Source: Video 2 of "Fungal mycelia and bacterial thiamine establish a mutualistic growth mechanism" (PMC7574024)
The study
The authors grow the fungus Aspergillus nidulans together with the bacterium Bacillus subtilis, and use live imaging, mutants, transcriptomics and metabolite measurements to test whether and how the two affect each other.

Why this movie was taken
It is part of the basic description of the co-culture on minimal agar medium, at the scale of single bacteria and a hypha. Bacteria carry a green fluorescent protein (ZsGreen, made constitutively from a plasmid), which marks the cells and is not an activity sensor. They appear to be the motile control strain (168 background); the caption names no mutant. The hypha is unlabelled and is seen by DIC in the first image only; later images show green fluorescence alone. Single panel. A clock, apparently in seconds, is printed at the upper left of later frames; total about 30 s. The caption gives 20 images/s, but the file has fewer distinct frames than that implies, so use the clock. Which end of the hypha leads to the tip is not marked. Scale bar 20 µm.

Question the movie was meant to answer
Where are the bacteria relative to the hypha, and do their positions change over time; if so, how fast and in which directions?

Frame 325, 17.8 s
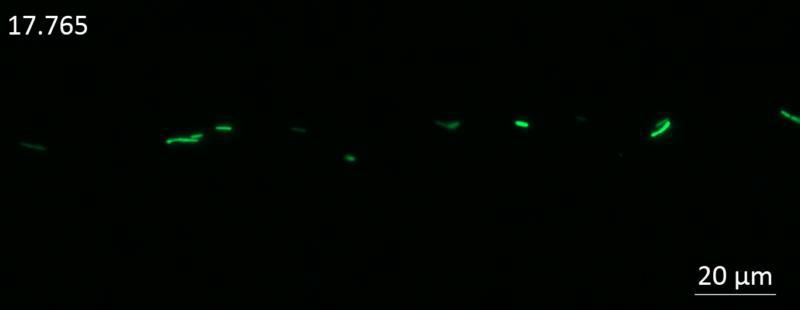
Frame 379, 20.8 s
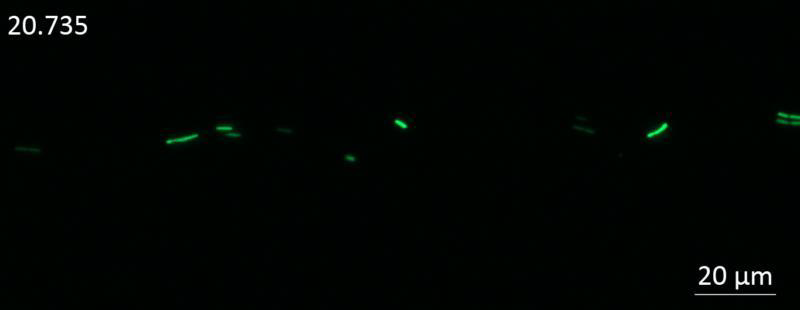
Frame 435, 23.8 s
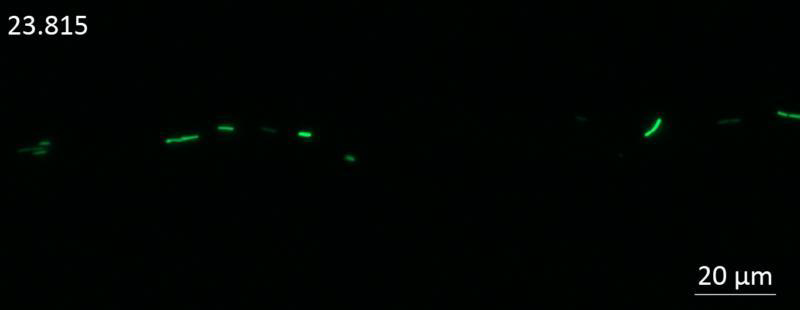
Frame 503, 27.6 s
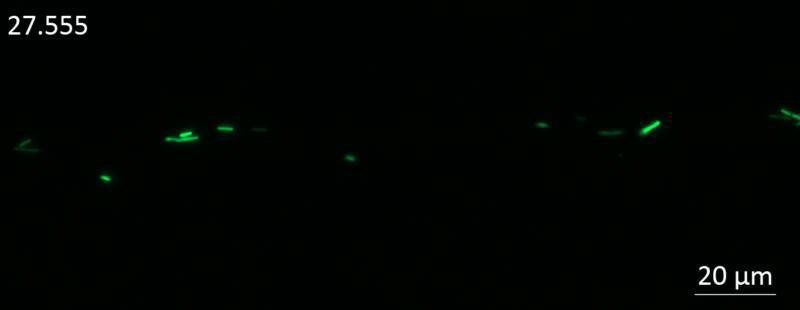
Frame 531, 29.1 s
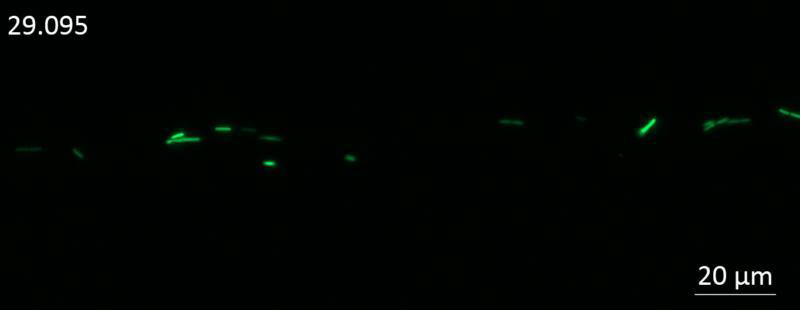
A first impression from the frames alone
A 'stopped' cell keeps drifting outbound at about 1 µm/s, far slower than any swimmer. Frames: the faint creeper judged stopped at 17.8 s moves roughly 14 µm away from the bump end by 29.8 s, about 1.1 µm/s, in small steps and with no clear return, while swimmers pass it both ways at 20-40 µm/s. Established in this study's separate Δhag movie: flagella-less cells move intermittently and essentially one way at up to about 2 µm/s. Inference: this cell may be an in-field flow tracer, so slow one-way flow and fast two-way swimming could coexist in one film. A weak swimmer, or a cell nudged by passing traffic, is also possible.

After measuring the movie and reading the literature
A slowed swimmer inches along the fungal thread
One bacterium that had been swimming along a fungal thread at about 11 µm/s nearly stopped and then crept on the same way in small jerks at about 1 µm/s; what pushes it was not tested, but a swimmer caught in a tight gap fits better than a particle carried by a current.

The first reader saw a real thing. A faint rod on the upper flank of the hypha moves about 12 µm in 11 s, roughly 1.1 µm/s, in steps, never going back by more than 0.05 µm, while swimmers pass it both ways. A cell anchored on the other flank stays fixed, so the stage did not drift. This is one cell in one movie.

What the still frames hid is its past. Followed through every frame, it enters from the right swimming at about 11 µm/s, slows near 16 s and then goes on in the same direction in bursts of 1.3-2.7 µm/s separated by full stops. Its passage through a crossing of three cells can be followed by eye frame by frame. It is not a cell that has never swum.

The cause is untested. No beads, no Δhag cells and no stained flagella share this hypha, and those tests cannot be run on these files. The evidence leans against a current. The straight rod ahead did not move during the creep, although it had slid the same way earlier. A slow cell about 100 µm away on the same flank moved the other way during the same seconds, falling to 1.9 µm/s. Fig 1D shows this same field with left marked as the base, so the creeper heads to the base, whereas flagella-less cells are reported to flow to the tip. Against my reading, Δhag cells also step, reaching about 2 µm/s in bursts, so jerky creep alone does not prove flagellar work; and liquid films can pulse or reverse.

Passing cells give no clear push. One overlaps it with 0.05 µm of movement, but three of four passes coincide with some leftward movement, including both right-going ones; a shift test gives p=0.23. With four passes this is not excluded.

Slow phases are common. About 5 cells (6 of 30 linked tracks, one counted twice) spent half a second or more below 3 µm/s in this movie, and 40 of 61 in Video 3. There, up to 21 of 69 long tracks had a 4-s one-way creep, 12 to the tip and 9 away (linking is approximate). Two directions suit self-driven or wedged cells better than one steady flow.

The ordinary reading, about 65%, is a swimmer caught in a tight part of the film and inching on by stick-slip, as the authors suggest for wedged cells. Slow and fast cells sharing a hypha are already measured in Pseudomonas. What remains new is one cell followed from swimming into creep: modest interest.

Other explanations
1) Passive carriage by film flow (first reader's inference), about 18%. For: one-way, stepwise, and step speeds (1.3-2.7 µm/s) overlap V5 Δhag bursts (33.2 to 52.9 µm in 10 s, about 2 µm/s); the bright straight rod also slid left about 4.8 µm between f60 and f300. Against: the cell arrived swimming; the straight rod was still from f300 to f540 while the creeper moved, though it may be attached; a slow cell about 100 µm away on the same flank moved the OPPOSITE way at the same time, though it may be swimming; Fig 1D labels left as 'to base', so the creeper goes to the base while Δhag flow goes to the tip, though on another hypha. Weakened, not excluded.
2) Nudging or backflow from passing cells, about 12%. For: both right-going passes (2 of 2) and one of two left-going passes coincide with leftward movement. Against: shift test p=0.17-0.25 at +-10 frames; 0.05 µm during a direct overlap; one step with no detected swimmer within 9.5 µm.
3) Sliding, or dragging by attached material or a failing motor, about 5%; untestable here.
4) Stage drift or tracking artefact, under 1%.

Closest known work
Nearest: PMC12718235 (opened at passages): single Pseudomonas putida on Pythium hyphae, moving cells from <1 to >100 µm/s, about two thirds below 5 µm/s, slow class mean about 2 µm/s. Same: slow and fast cells share a hyphal film. Differs: species; cell identity was often lost. Left as new: only that one B. subtilis cell is followed from about 11 µm/s swimming into about 1 µm/s one-way creep.
PMC7574024 (source, opened): proposes stick-slip of swimmers and shows Δhag flow; no mention of this cell.
PMC9476585 (opened at passages): films on printed hypha mimics; thick films carry non-motile cells by flow, thin ones do not, but non-motile cells travel with motile ones; bears on the flow and nudging rivals.
PMC13637486 (opened at passages): pulsing liquid films move P. putida on Pythium and occasionally invert the flow; keeps the flow rival alive.
PMC6502825 (abstract only): E. coli transiently trapped in porous media.
PMC13188907 (abstract only): sustained low-speed 'pause' mode of P. aeruginosa in soft agar.

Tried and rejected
A first tracker was captured by bright passers and replaced by one that masks them. Positions after about f530 rejected (halo of straight rod). A first attempt at the opposite slow mover locked on another cell and was redone; in the same run the track of the long dim rod that turns back gave too few points and is not used. V1 kymograph failed on memory; the rerun has a background artefact on the left and is only qualitative. Automatic linking double-counts at least one cell here and swaps identities, so its counts are approximate; a swapped long track in V2 ends at 34 µm, not at the creeper. My earlier statement that steps do not follow passers was too strong and is withdrawn: the shift test shows no significant coupling but has only 4 passes.

